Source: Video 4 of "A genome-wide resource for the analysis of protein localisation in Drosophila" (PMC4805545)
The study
The authors build a genome-wide library of GFP-tagged Drosophila genes in large genomic (fosmid) clones, make fly lines carrying some of them as an extra gene copy under the gene's own regulatory sequences, and examine the tagged proteins in several tissues and stages.

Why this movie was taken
It is a test of long-term live imaging in an intact pupa, viewed through a small window cut in the pupal case over the thorax, where the indirect flight muscles are developing. The pupa expresses Act88F-GFP, a superfolder-GFP-tagged actin isoform chosen because it was already known from flight muscles and a few leg muscles. The single grey channel is GFP. Each frame is a Z-projection of a two-photon stack, one every 20 min for 19 h at 27 °C, starting at about 14 h after puparium formation (APF). The printed clock (hh:mm) counts from the start of filming. Display contrast was changed several times during the movie, so brightness cannot be compared directly between all frames. No scale bar is given.

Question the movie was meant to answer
Can a tagged protein at endogenous expression levels be followed for many hours in a living pupa, and where and when is Act88F-GFP seen?

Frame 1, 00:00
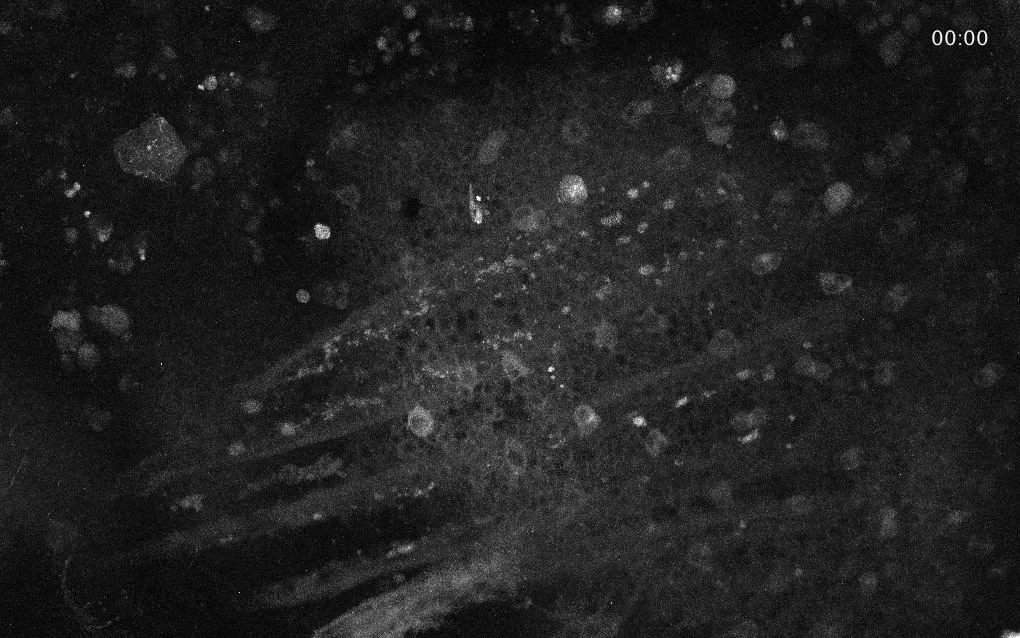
The system is the thorax of a living pupa as it builds its indirect flight muscles, the large fibres that will power the wings by deforming the thorax. Known from other work, the dorsal longitudinal muscles form when myoblasts fuse with surviving larval muscles that then split, while the dorsoventral muscles form from new founder cells. The myotubes attach to epidermal tendon cells, compact, and only later assemble myofibrils. Act88F is the main thin-filament actin of these muscles, so the tagged copy, under its own regulatory sequences, should report when a myotube commits to the flight-muscle programme and let its shape be followed for hours.

At about 14 h APF that programme seems barely begun. Elongated, tapering bands, probably developing myotubes or larval templates, are only slightly above the surrounding tissue, with one stronger band at the ventral or lateral edge of the group. No striations or fibrils are resolved. Scattered round cells, some with bright granules, are probably haemocytes carrying debris from larval tissue, and the large polygonal cell may be fat body; their signal could be autofluorescence rather than Act88F-GFP. Small dark discs between the bands may be nuclei or vacuoles that exclude the signal.

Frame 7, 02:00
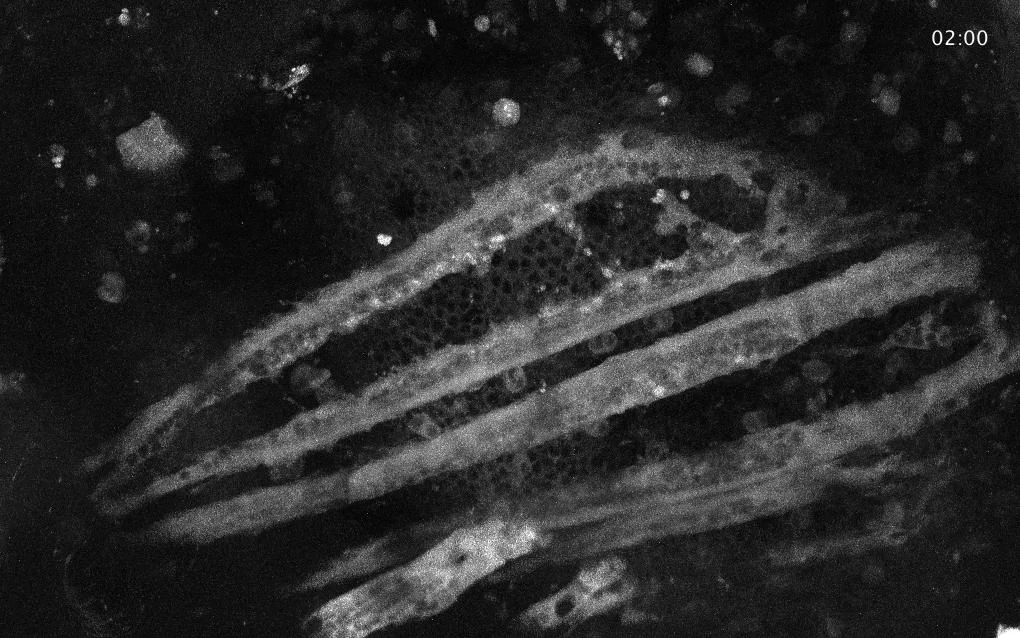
The flight-muscle myotubes have now switched on Act88F in earnest. Over two hours the third myotube's signal roughly triples above background while the honeycomb of small cells around it dims and the round cells stay about level, so a display change alone cannot explain it. The tagged actin fills the myotubes diffusely, with no resolved fibrils, and spares small discs along their edges, probably nuclei. This fits actin accumulating before sarcomere assembly. The large polygonal cell also brightens, about twofold, so it is no fixed reference and may make some reporter itself.

The two uppermost myotubes are joined at one end and linked by thin bridges across a gap that becomes clearer from about 01:20. That is probably one larval template splitting into two dorsal longitudinal fibres, a process known at this age. Rows of bright granules line the edges facing this gap and thin out by 02:00; they could be larval debris or material from newly added cells. The brighter ventral or lateral block and the smaller one emerging beside it may be dorsoventral muscles.

The dark discs between myotubes form a regular honeycomb, so they are more likely nuclei of packed cells, myoblasts or overlying epidermis, than vacuoles. Fusion itself is not resolved.

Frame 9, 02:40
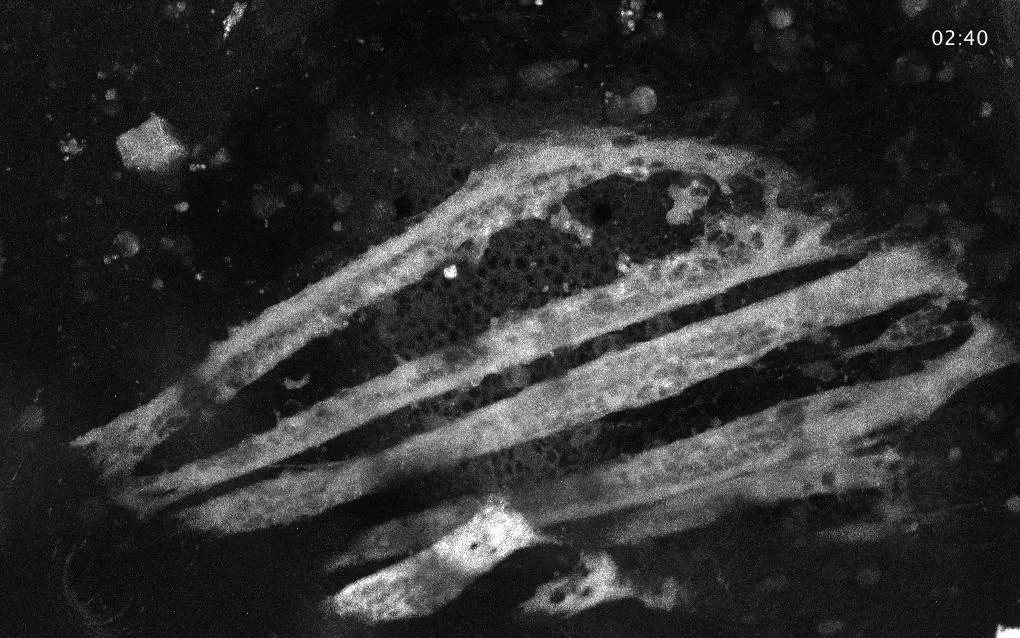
The upper pair of myotubes is coming apart, which strengthens the reading of one larval template splitting into two dorsal longitudinal fibres. At 02:00 thin cytoplasmic strands still crossed the gap. By 02:20 the longer one had broken, leaving a stub on the upper myotube that then shortens and thickens, while the other strand rounds into an apparently isolated lump. Recoil of strands under tension, or active cortical contraction, could explain this. The shared end remains joined by a broad, nucleus-rich bridge, so separation is incomplete.

Act88F-GFP is still accumulating: the second and third myotubes brighten by about a third to two thirds in 40 min while the honeycomb cells barely change. The large polygonal cell brightens by almost a third as well, so the myotubes exceed it only slightly. The signal remains diffuse, without resolved fibrils.

The bright ventral or lateral block changes from a blunt end to a flared one with pointed projections, and its smaller neighbour also spreads an extension. These are probably dorsoventral myotubes exploring for tendon cells, though contact is not visible. The honeycomb cells stay dim, so they have not visibly switched on Act88F.

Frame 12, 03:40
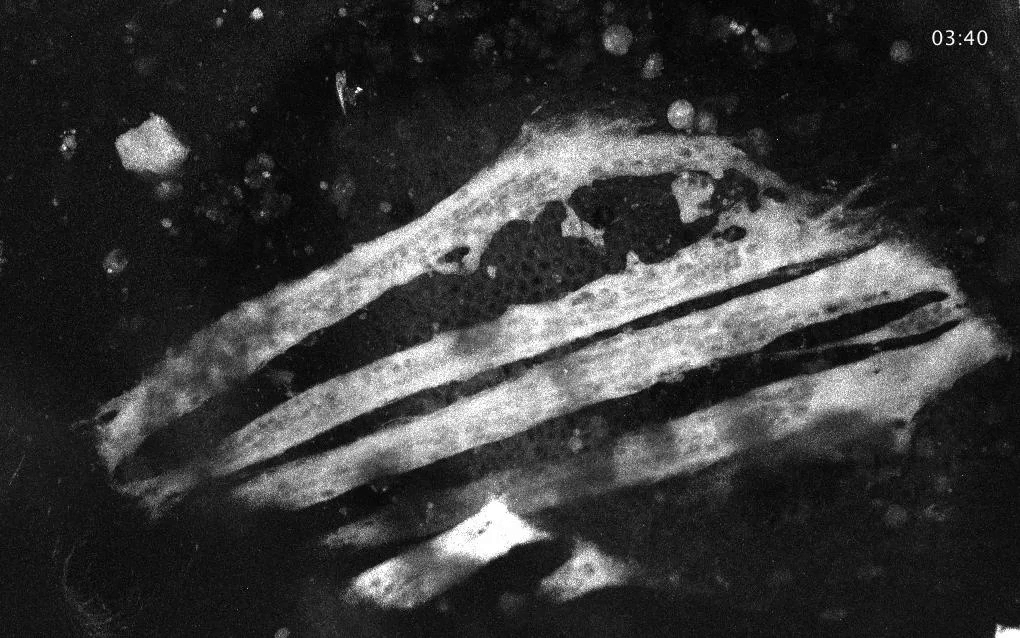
The flight-muscle myotubes are thickening as they load with Act88F. Their signal keeps rising, though the large polygonal cell brightens in step, and the second and third fill in toward each other until only a narrow cleft remains. Continued myoblast fusion would supply the extra cytoplasm; in other work it goes on until about 24 h APF (PMC6005683), though no fusion is resolved here. Flattening or a display change may exaggerate the width. The actin still looks diffuse.

Separation of the upper pair has slowed. The broken strands persist as stubs and lobes on the facing edges, and the lump I called isolated now appears continuous with the upper myotube. The shared end remains bridged, but fine spikes fan out beyond it, probably exploratory extensions toward tendon cells. The opposite tip of the upper myotube changes from tapered to blunt, perhaps as attachment begins to organise.

The smaller presumed dorsoventral muscle largely loses its side extension and becomes more compact, while the larger keeps its pointed flare. The lowermost long band fades abruptly beneath a soft-edged shadow, so it is probably obscured rather than lost.

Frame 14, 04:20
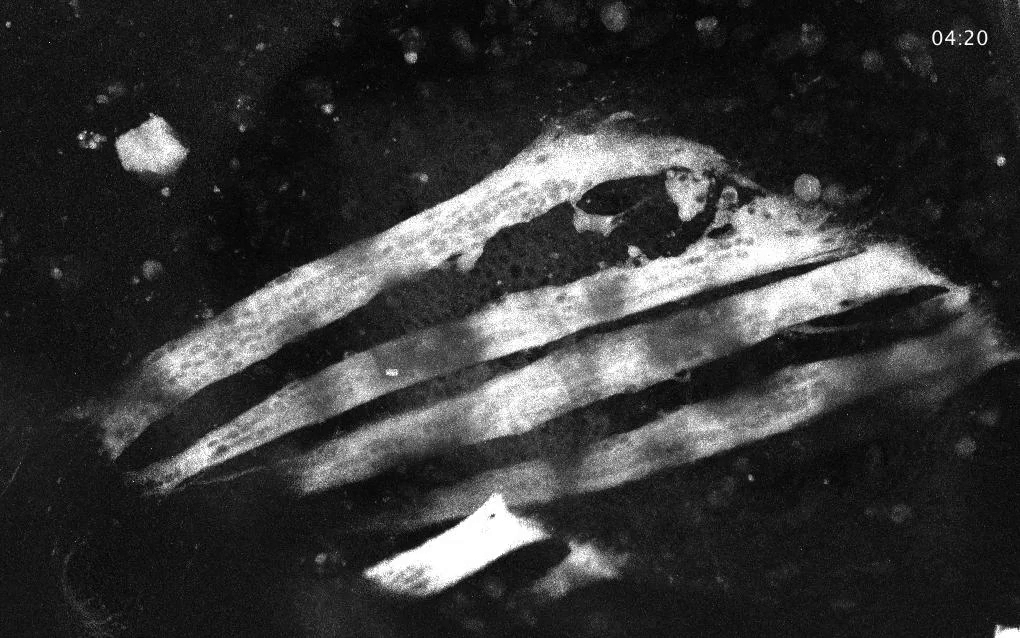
The upper pair is still dividing, mainly at its shared end. The nucleus-rich bridge there holds until 04:00, then thins into small lobes and narrow strands with dark gaps between them, so the two dorsal longitudinal myotubes are close to separate but still touching. Left-over cytoplasm seems to be drawn back in: the looped stub on the upper myotube opens into a hook, then shortens. The sliver between the third and fourth myotubes also fades to a thin strand, probably the remnant of another split.

The spikes beyond the shared end become shorter and less spread, perhaps as exploration gives way to tendon-cell attachment, though no contact is visible. The upper myotube's nuclei now show as lengthwise rows of dark ovals; higher signal or contrast may have revealed this order rather than created it. No fibrils are resolved.

The lowermost band partly reappears, which supports obscuring rather than loss. Similar dark patches shift along the other myotubes, so the third's apparent retraction at the end opposite the shared one may also be shadow.

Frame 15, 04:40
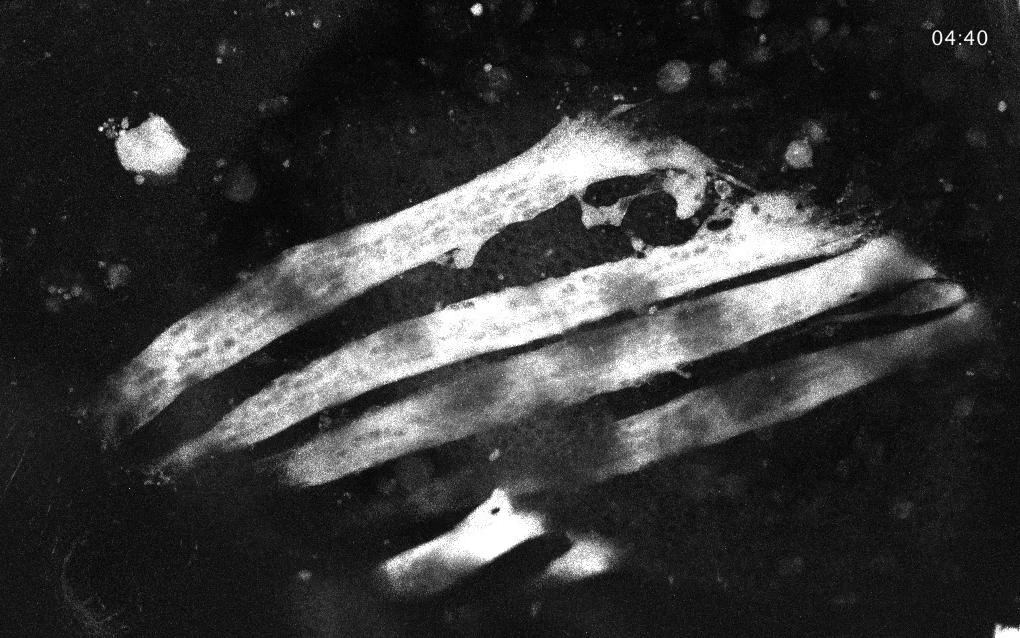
The upper two dorsal longitudinal myotubes are still resolving their last connections, now mostly by reshaping left-over cytoplasm. At the shared end the broad lobe draws out into a curled arm hanging from the upper myotube, with only small lobes and strands linking it to the second. The inner stub thickens and its enclosed gap narrows, as if it were being reabsorbed, but a thin process still reaches toward the second myotube. The thin sliver between the third and fourth also becomes a club near their common end, consistent with a split remnant being drawn back.

Fine spikes still fan from the second myotube's tip, so I was too quick to suggest that exploration was giving way to attachment.

Rows of probable nuclei now show in the second and third myotubes too, as expected of fibres fed by fusion. About half of the lowermost myotube disappears again while dark patches shift along its neighbours, which favours moving overlying tissue over real loss. No fibrils are resolved.

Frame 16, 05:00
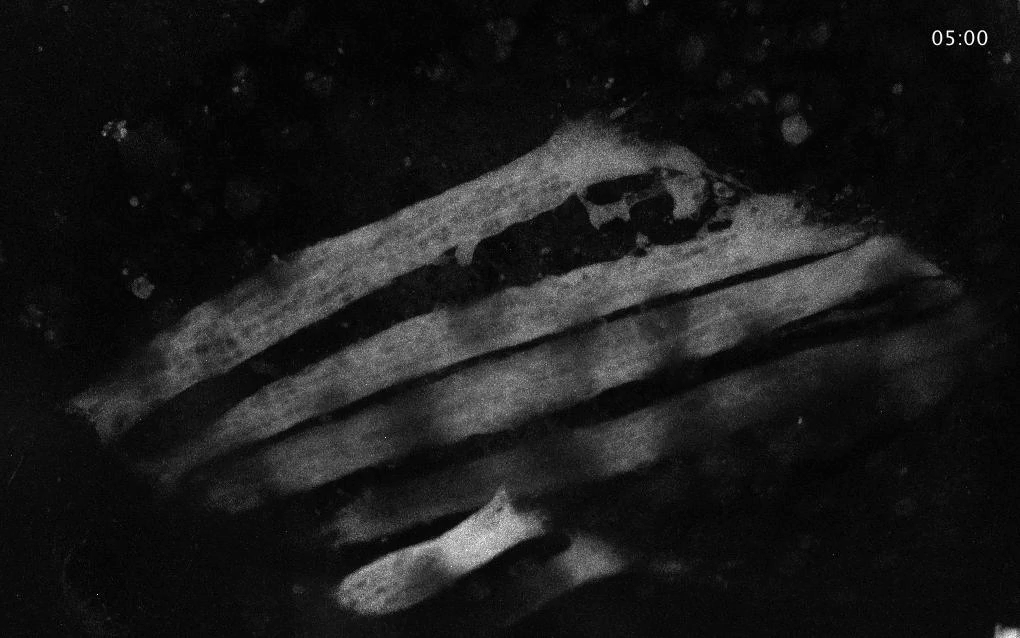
The dorsal longitudinal myotubes hold their arrangement, with only slow remodelling where the upper pair divided. The upper myotube's inner stub loses most of its side lobe and becomes a simple peg, consistent with left-over cytoplasm being drawn back in. The curled arm and two-pronged remnant persist, still tethered by thin strands, so clearing these remnants is much slower than the first strand break.

Several muscles suddenly look longer at the end opposite the shared one: the upper myotube ends in a ragged, splayed tip, the third and lowermost reappear farther along, and the larger presumed dorsoventral muscle shows a rounded, nucleus-containing end. Such simultaneous gains probably mean a shifted imaging depth or moving shadows rather than growth, and they support the third myotube's earlier "retraction" being shadow.

The large polygonal cell loses nearly all its signal within 20 min, far more than the two- to threefold dimming of everything else. A barely visible outline stays in place beside granules that have not moved, so it has not drifted away. It may have burst and lost its soluble label, bleached, or slipped out of the imaged depth. The general dimming cannot be read as lost Act88F-GFP, because display contrast changes. No fibrils are resolved.

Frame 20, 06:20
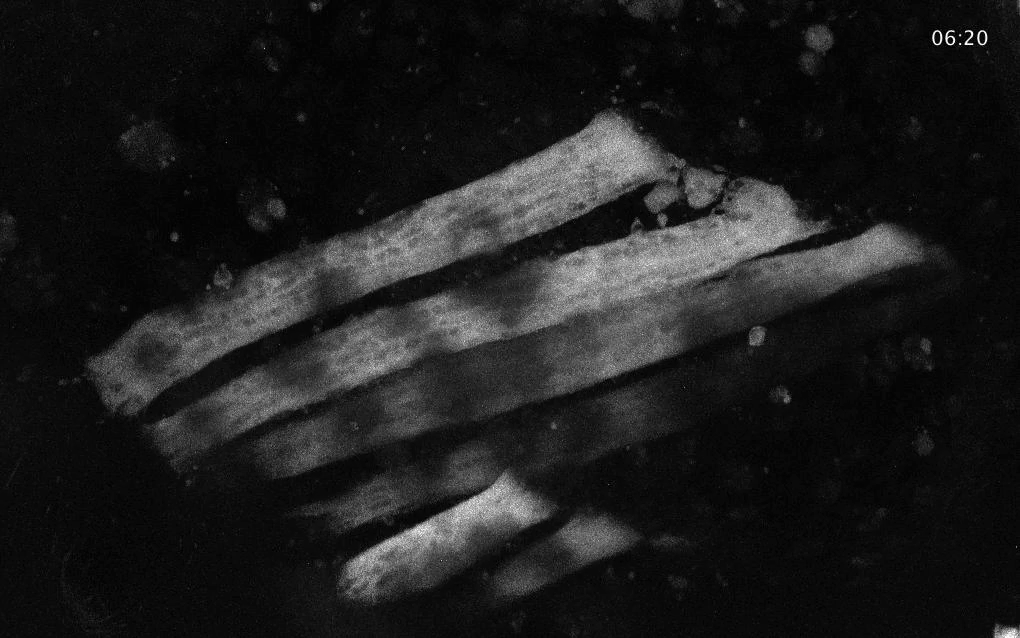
The two upper dorsal longitudinal myotubes have now almost finished separating, and their shared end resolves in two ways. Between 05:20 and 05:40 the upper myotube's broad link to the curled arm gives way and its end squares off. The remnants left between the pair then become blocky and finally rounded, as membrane-bound pieces would once released from tension. So I was wrong to expect all this cytoplasm to be drawn back: some probably pinches off, though thin tethers could remain. The inner peg, by contrast, flattens and is no longer distinct by 06:20, consistent with reabsorption.

The gap between the upper pair narrows and the second and third myotubes nearly touch, so the fibres are thickening or packing closer. Their ends become blunter and fine spikes become sparse, which again suggests a shift from exploration toward tendon-cell attachment, although tendon cells are unseen. Faint lengthwise streaks accompany the rows of nuclei, but no fibrils are resolved. The presumed dorsoventral muscles only flicker as shadows pass.

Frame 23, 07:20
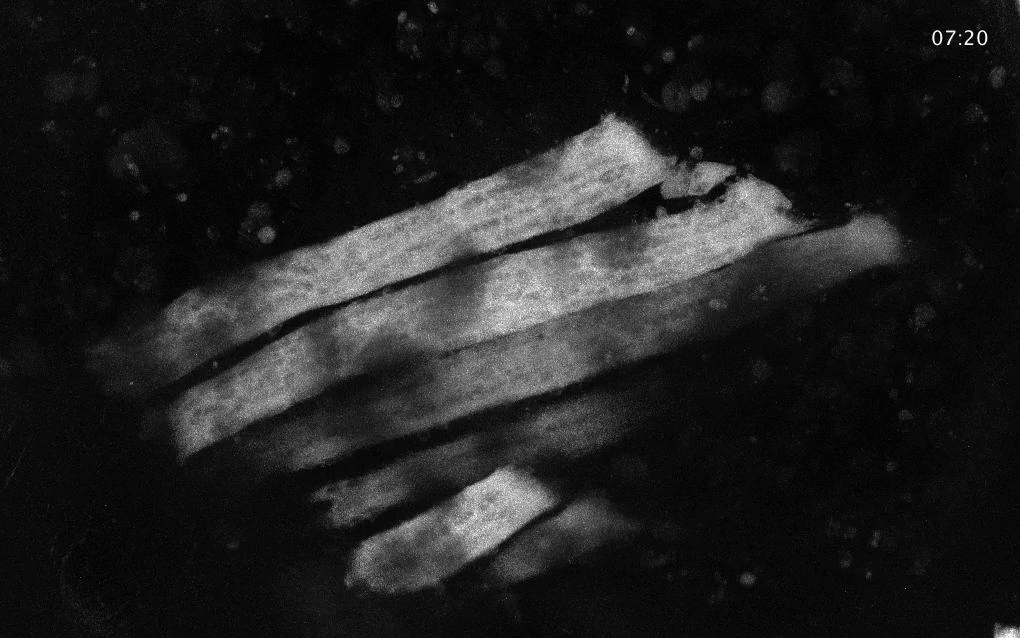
The dorsal longitudinal myotubes are becoming thicker, more closely packed units and may be starting to compact. The gap between the upper pair narrows to a slit along much of its length. The third myotube's tip near the shared end draws back slightly in each frame and turns from tapered to rounded, while the second's opposite end squares off. In other work, these muscles shorten strongly after about 20 h APF while anchored to tendon cells, and this pupa is now near 21 h. The change is still small, though, and the upper myotube's dim far end is probably shadowed rather than retracted.

The rounded remnants between the upper pair crowd together into an angular block spanning most of the remaining gap. They may be squeezed by the converging fibres or rejoining, so my inference that they had pinched off is now less secure.

Lengthwise dark rows sharpen in the upper myotube at 06:40–07:00, consistent with aligned nuclei; diffuse Act88F-GFP still shows no resolved myofibrils. The presumed dorsoventral muscles hardly change beyond moving shadows.

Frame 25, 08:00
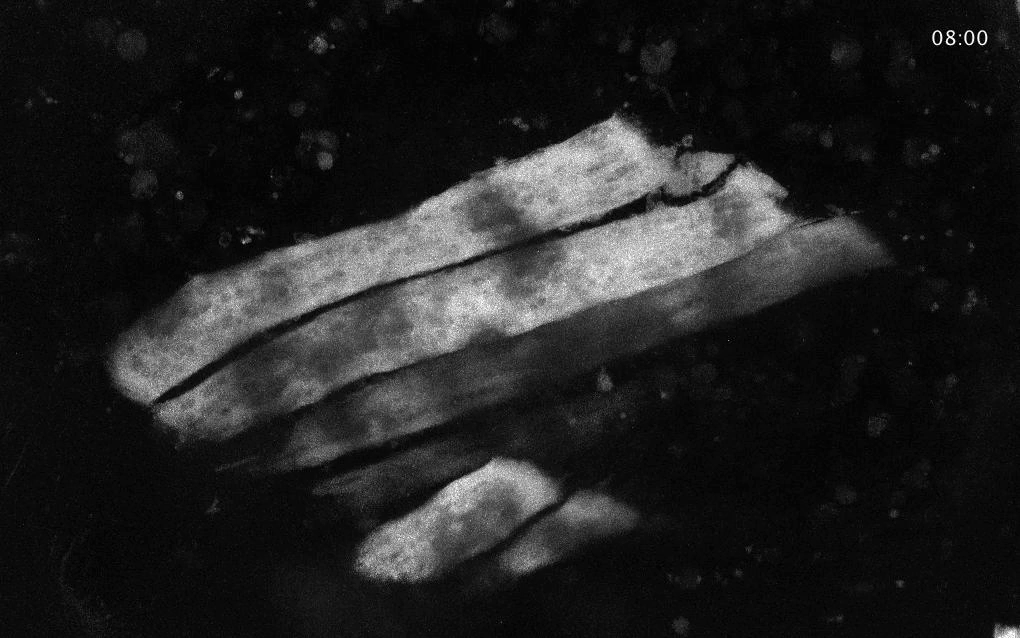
The dorsal longitudinal myotubes keep packing together, and the third is now clearly drawing in at the shared end. Its tip retreats by a similar step every 20 min and turns oblique, even though the larger presumed dorsoventral muscle does not move that way, so sample drift is not the cause. The upper pair shortens little in this interval. Contraction against forming attachments is the likely reason, as other work describes compaction from about 20 h APF (PMC6453563).

The slit between the upper pair narrows, and the remnant block now abuts the upper myotube with only a faint seam, while a thin dark crack still parts it from the second. This weakens my pinching-off reading: the upper myotube may be reabsorbing the block, or simply pressing against it, since membranes are not labelled. The upper myotube's far end returns at 07:40 as a bright, smoothly rounded tip, confirming that it was shadowed.

Dark patches change place every 20 min and one spans two fibres, as expected if free cells or fat body drift above them; the lowermost myotube's fading is probably the same effect. The larger presumed dorsoventral muscle rounds its angular end. Faint lengthwise streaks persist, but no myofibrils are resolved.

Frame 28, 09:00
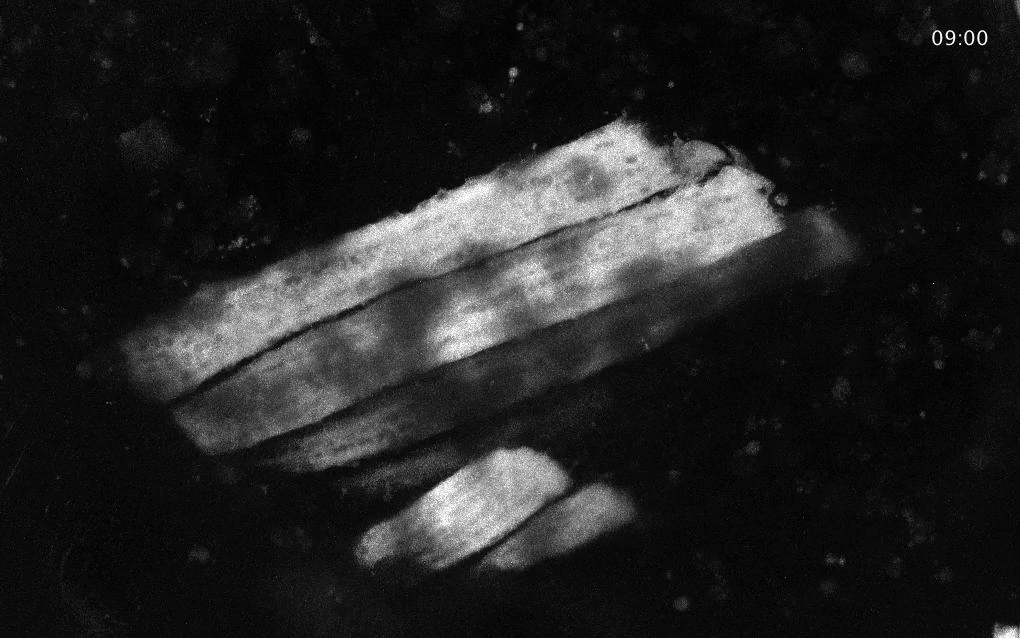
The dorsal longitudinal myotubes are compacting, at about 23 h APF. The third myotube's tip near the shared end keeps drawing back. The second loses about 4% of its length over the hour, from both ends, and its far end becomes squarer, consistent with tension between attachments. The larger presumed dorsoventral muscle drifts slightly toward the shared end, so the retreat of these tips is shortening and not whole-tissue movement; the upper myotube's far tip is partly shadowed and harder to judge. In other work, tendon cells keep hold of shortening flight muscles through long cellular extensions (PMC6453563); nothing here labels those.

The remnant between the upper pair shrinks from an angular wedge to a smaller, rounded lobe still pressed against the upper myotube. That favours gradual reabsorption, although fragmentation is possible. The cleft below it continues to narrow.

Lengthwise streaks show better in the third and the larger presumed dorsoventral muscle at 09:00. Actin may be starting to align there, but rows of nuclei could look similar, and no myofibrils are resolved. The large dark patches still jump between fibres, so they do not report Act88F loss.

